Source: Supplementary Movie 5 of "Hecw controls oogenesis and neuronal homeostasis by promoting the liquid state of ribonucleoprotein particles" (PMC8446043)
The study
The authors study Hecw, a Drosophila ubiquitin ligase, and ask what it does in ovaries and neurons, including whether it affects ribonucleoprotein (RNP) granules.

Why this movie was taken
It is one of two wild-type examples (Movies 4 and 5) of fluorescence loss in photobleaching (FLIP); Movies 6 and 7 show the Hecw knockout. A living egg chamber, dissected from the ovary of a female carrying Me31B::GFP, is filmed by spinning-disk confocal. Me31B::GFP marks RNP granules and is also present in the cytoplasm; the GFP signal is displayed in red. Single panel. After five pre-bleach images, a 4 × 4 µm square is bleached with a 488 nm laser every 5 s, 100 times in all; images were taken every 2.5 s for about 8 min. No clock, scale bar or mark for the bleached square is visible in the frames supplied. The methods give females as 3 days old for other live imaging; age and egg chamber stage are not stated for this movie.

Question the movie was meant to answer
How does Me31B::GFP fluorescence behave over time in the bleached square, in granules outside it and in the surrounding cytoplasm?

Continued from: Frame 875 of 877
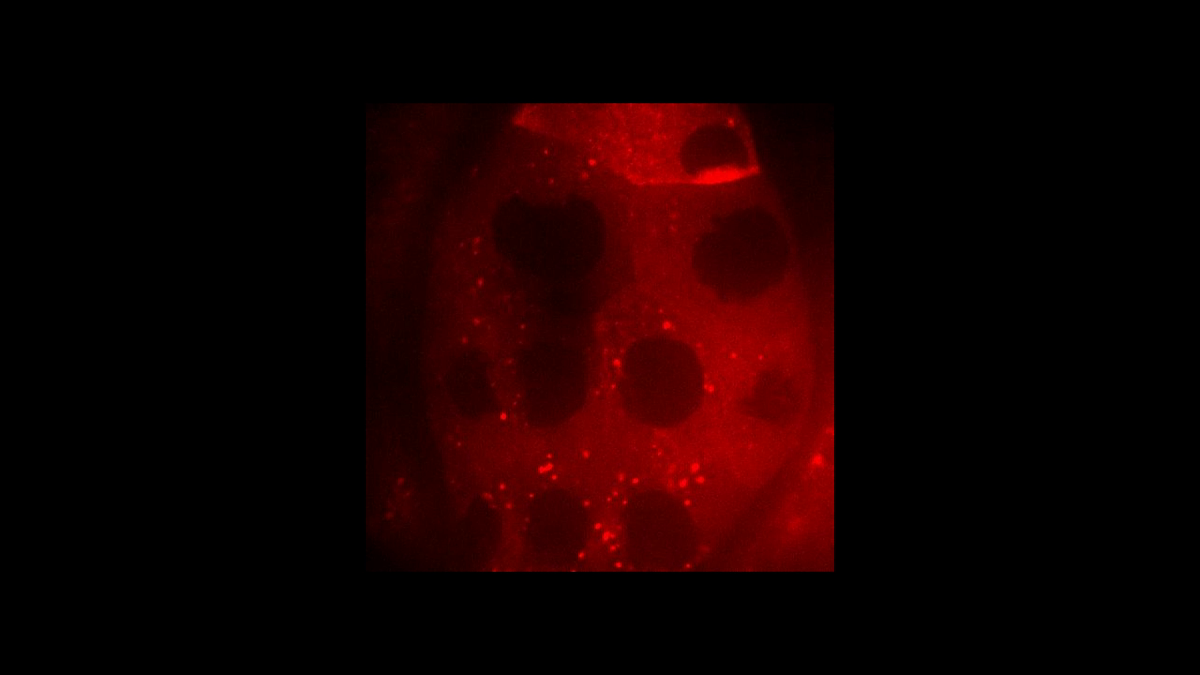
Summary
Nurse cells supply RNA and protein to the oocyte, and Me31B, which helps keep maternal mRNAs silent, occupies two pools in them: diffuse cytoplasm and bright granules. The first pulse, about 12 s in by the imaging rate, cut the square to about 40% of its brightness, extinguished a granule and already left a faint halo. Between pulses the square regained a little, as mobile Me31B entered, and its surroundings drained: diffuse signal in the bleached cell was down by nearly 30% at about 75 s and by about half at 4.5 min, and had nearly levelled off at a little over a third by about 8 min, probably balanced by supply from outside the plane. By 6.5 min the depleted zone ended in a clear curved step, probably a membrane between sister cells. The oocyte and distant nurse cells stayed bright. One granule crept into the depleted zone and stayed fluorescent for over four minutes in all, dimming in the last two, then disappeared. Elsewhere, granules drifted, gathered and separated, and many moved through the optical section, so their individual fates remain uncertain.

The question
The movie answers this partly. It is clear for the square and cytoplasm: fluorescence in the square drops sharply by frame 23, refills slightly between pulses and sinks to a few per cent, while nearby cytoplasm fades progressively (frames 135, 469, 691) before nearly levelling off (875). Diffuse Me31B is therefore mobile, though its loss stays mostly local; the neighbour across the step loses about a quarter.

For granules it is suggestive only. One beside the oocyte-side nucleus keeps its excess brightness while its surroundings darken (frames 357–579), favouring slow exchange, but fades by 691 and is gone by 875. Another on the opposite nucleus sits on the step, so I would not count it as retention. Taken together, granule signal in the depleted cell falls by very roughly a third to a half, about as much as the diffuse pool, but swings as large occur in undepleted cytoplasm as granules cross the plane, so this cannot separate exchange from movement. In the other wild-type example, granules beside the patch vanish while a row slightly farther off persists. Bleaching of whole Me31B granules in other work, in mature oocytes and earlier stages, gave limited or no recovery (PMC8555633). Rates would need granules tracked in depth.

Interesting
First, the depletion stops at a curved step (frames 469–875), and the other wild-type example also develops a sharp edge, so sister nurse cells may exchange Me31B slowly despite ring canals. I am fairly confident of the step, less so of its cause. A membrane and ring-canal marker, with bleaching placed beside a canal, would test it; free GFP would show whether any slow passage is specific to Me31B.

Second, the Me31B-rich band between the oocyte nucleus and the nurse cells thickens from a thin strip (frame 1) into a lens (469–875). Local RNP accumulation or nuclear movement could do this, but a shifted focal plane is equally likely. Z-stacks with labelled gurken mRNA, with and without microtubule depolymerisation, would help.

Third, granules farther from the oocyte look larger, and touching ones stay lobed or separate again. They may be viscous or gel-like, or merely adhere. I am moderately sure that rapid fusion is absent here, because overlap in depth remains possible, but another movie of this study is presented as wild-type granules fusing, so this is no evidence that they cannot. Fast volumetric imaging and bleaching half of a granule would distinguish these.

